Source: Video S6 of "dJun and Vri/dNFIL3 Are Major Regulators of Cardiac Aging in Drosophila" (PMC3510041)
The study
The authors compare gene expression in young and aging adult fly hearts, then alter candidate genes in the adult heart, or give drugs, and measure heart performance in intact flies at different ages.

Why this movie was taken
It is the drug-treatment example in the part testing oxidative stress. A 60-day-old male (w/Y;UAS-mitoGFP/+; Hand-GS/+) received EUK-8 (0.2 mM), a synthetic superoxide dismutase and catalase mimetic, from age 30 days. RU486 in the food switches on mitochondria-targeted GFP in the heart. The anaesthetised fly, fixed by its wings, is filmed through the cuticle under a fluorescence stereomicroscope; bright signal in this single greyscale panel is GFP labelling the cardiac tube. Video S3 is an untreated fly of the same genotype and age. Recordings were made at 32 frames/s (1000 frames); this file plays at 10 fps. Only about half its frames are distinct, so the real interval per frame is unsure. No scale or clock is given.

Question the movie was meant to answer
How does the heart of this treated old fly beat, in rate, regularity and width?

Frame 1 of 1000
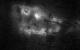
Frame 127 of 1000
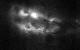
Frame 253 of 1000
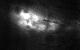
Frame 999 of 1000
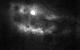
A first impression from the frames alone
Wide chamber occupies two axial positions, so length and width do not change together. Seen: in frames 1 and 115 the chamber is about as wide as at rest, but the brightest spot and posterior lobe sit further tailward than in frames 29, 58 and 86, while the dark-centred spots hold position. The posterior lobe appears to move more than the front of the lower wall, suggesting stretch as well as sliding. Inference: the chamber follows a loop, lengthening or being pulled tailward before narrowing and returning by another path. Pull by posterior segments, ventral longitudinal muscle or alary muscles could cause it. The background describes width only, so this would be an additional mechanical readout.

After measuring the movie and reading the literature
Open fly heart chamber sometimes stretches tailward
In this one old fly, in 28 of 235 frames where the heart chamber is open, its rear end lies about 20 micrometres further tailward at an unchanged width while its front end stays almost still, mostly when beats come quickly; the overlying skin shifts the same way, and what pulls is unknown.

Limits first. What pulls, whether heart or body wall moves first, and which way the beat travels could not be tested: there are two or three samples per beat and no view of the abdomen. The lengthening is seen in one fly, 1 of 6 movies.

What is seen: among 235 frames with an open chamber, 28 have the rear edge about 5.4 px tailward at matched width (26.5 vs 26.2 px), while the front edge moves 0.5 px. Displacement grows along the chamber: front and mid lower wall 0.5 px, rear wall 1.5, bright spot 3, rear lobe 5.5. So the imaged chamber lengthens, by about 19 um at the lobe. Width explains none of the rear-edge variance. It is a range, not clearly two positions.

The reader's fixed marks are not all fixed. Front cuticle spots barely move, but the rear cuticle spot and background shift 1.5-1.6 px and follow the rear edge (r=0.88-0.89). Heart and body wall are coupled, which keeps abdominal movement a rival as likely as a heart-driven pull.

The proposed loop within each beat is not shown. Tailward frames instead go with fast beating: about 14 of 42 wide frames when beats are dense, 14 of 191 otherwise. Twenty-two of 28 precede a systole in the next sample, yet 81 of 103 wide frames just before systole are not tailward. In 22 short beats of the fast mode the rear is furthest tailward while the chamber is open; in 30 slow beats it is furthest tailward at systole. This comparison is partly circular, because the modes were cut on the rear edge. Seven longer fast beats show no swing, and the cuticle hardly swings on average in the short ones. Frames 105-107 show an open chamber becoming stretched with no sampled systole between. The neighbouring A2 wall is not contracted in tailward frames. A posterior pull in a fast beating mode (35%), body-wall movement (35%) and incomplete axial relaxation or overshoot (20%) all remain open.

None of five other movies, including the untreated 60-day fly, shows the stretch: rear-minus-front shifts reach 0.5-2.0 px against 5.3 px here, and the 45-day control slides as a whole. Nothing follows about EUK-8.

The paper's figures and passages that I read (Figures 1, 2, S2, Text S1) measure only a transverse row. The nearest opened paper ties bursts of abdominal contraction to heart mode in mosquitoes. What is left as new is axial stretch at constant width in one fly, and a caution that transverse M-modes miss it.

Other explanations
1. Abdominal or body-wall movement dragging the rear heart (about 35%). For: rear cuticle displacement alone explains 77% of rear-edge variance in wide frames; the two change together between consecutive wide frames, r=0.88. Against: the lobe moves 5.5 px, over three times the cuticle; cuticle also moves about 0.9-1.2 px at ordinary systoles, so the heart, or something locked to it, may move the cuticle. Direction of cause untested.
2. Incomplete axial relaxation or elastic/alary overshoot when beats come quickly (about 20%). For: the rear is tailward at systole in both modes (57.3 fast, 57.0 slow), so short diastoles could leave it there. Against: tailward frames reach 59.7, beyond systole; 5 slow-mode two-sample beats return to 53.5 (few, and mode is defined from the rear edge); 105 relaxes before 107 stretches.
3. Tilt, depth or focus change under patchy cuticle (about 8%). For: widefield 80x50 px, and the walls dim. Against: several landmarks shift in a graded way.
4. Whole-animal drift or stage motion (about 1%): front wall 0.5 px, lobe 5.5 px. Codec artefact (about 1%): it recurs through the movie.
5. EUK-8 effect: not testable with one treated fly.

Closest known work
Nearest: PMC2944847 (opened by keyword), mosquito Anopheles. Heart alternates anterograde (3.96 s) and retrograde (2.30 s) periods, and bursts of abdominal contraction begin in anterograde periods. Same: seconds-long alternating modes with body-wall movement. Differs: other species, beat direction known, no chamber strain in the passages read. Left as new: a measured axial stretch of the open anterior chamber at constant width, in one Drosophila; its link to beat direction is not tested here.
PMC10822924 (opened by keyword): alary muscles and ventral longitudinal muscle; in Calliphora systole elongates elastic alary fibres. Same: anatomy that could transmit pull. Differs: no axial chamber strain in the passages read.
PMC8623483 (opened by keyword): Drosophila heart anatomy, ventral longitudinal muscle, A2-A4 valves.
PMC3510041 (source): width and timing only.
PMC6447591 (not opened, abstract opening only): Drosophila OCT beat counting. The search covered open-access titles and abstracts only, so absence is weak evidence.

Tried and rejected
- A2 contracting in counter-phase: A2-box brightness seemed to support it (r=0.72 with A1 in slow, 0.01 in fast mode; r=0.78 with rear edge), but the box catches sliding tissue and the A2 lower wall is not in its systolic position. Not supported.
- Conduction direction by lead/lag: zero lag everywhere; too coarsely sampled to decide.
- Faster beats inside bouts: 2.84 vs 3.88 samples, circular-shift p=0.002. Kept as support; bouts come from the rear edge but beats from lumen brightness.
- Strict periodicity: autocorrelation only 0.21 near 60 samples; bouts recur loosely.
- Two discrete states: not shown.
- Tracking in systole: low correlations and bright-spot peak jumps, so strain is claimed for wide frames only.

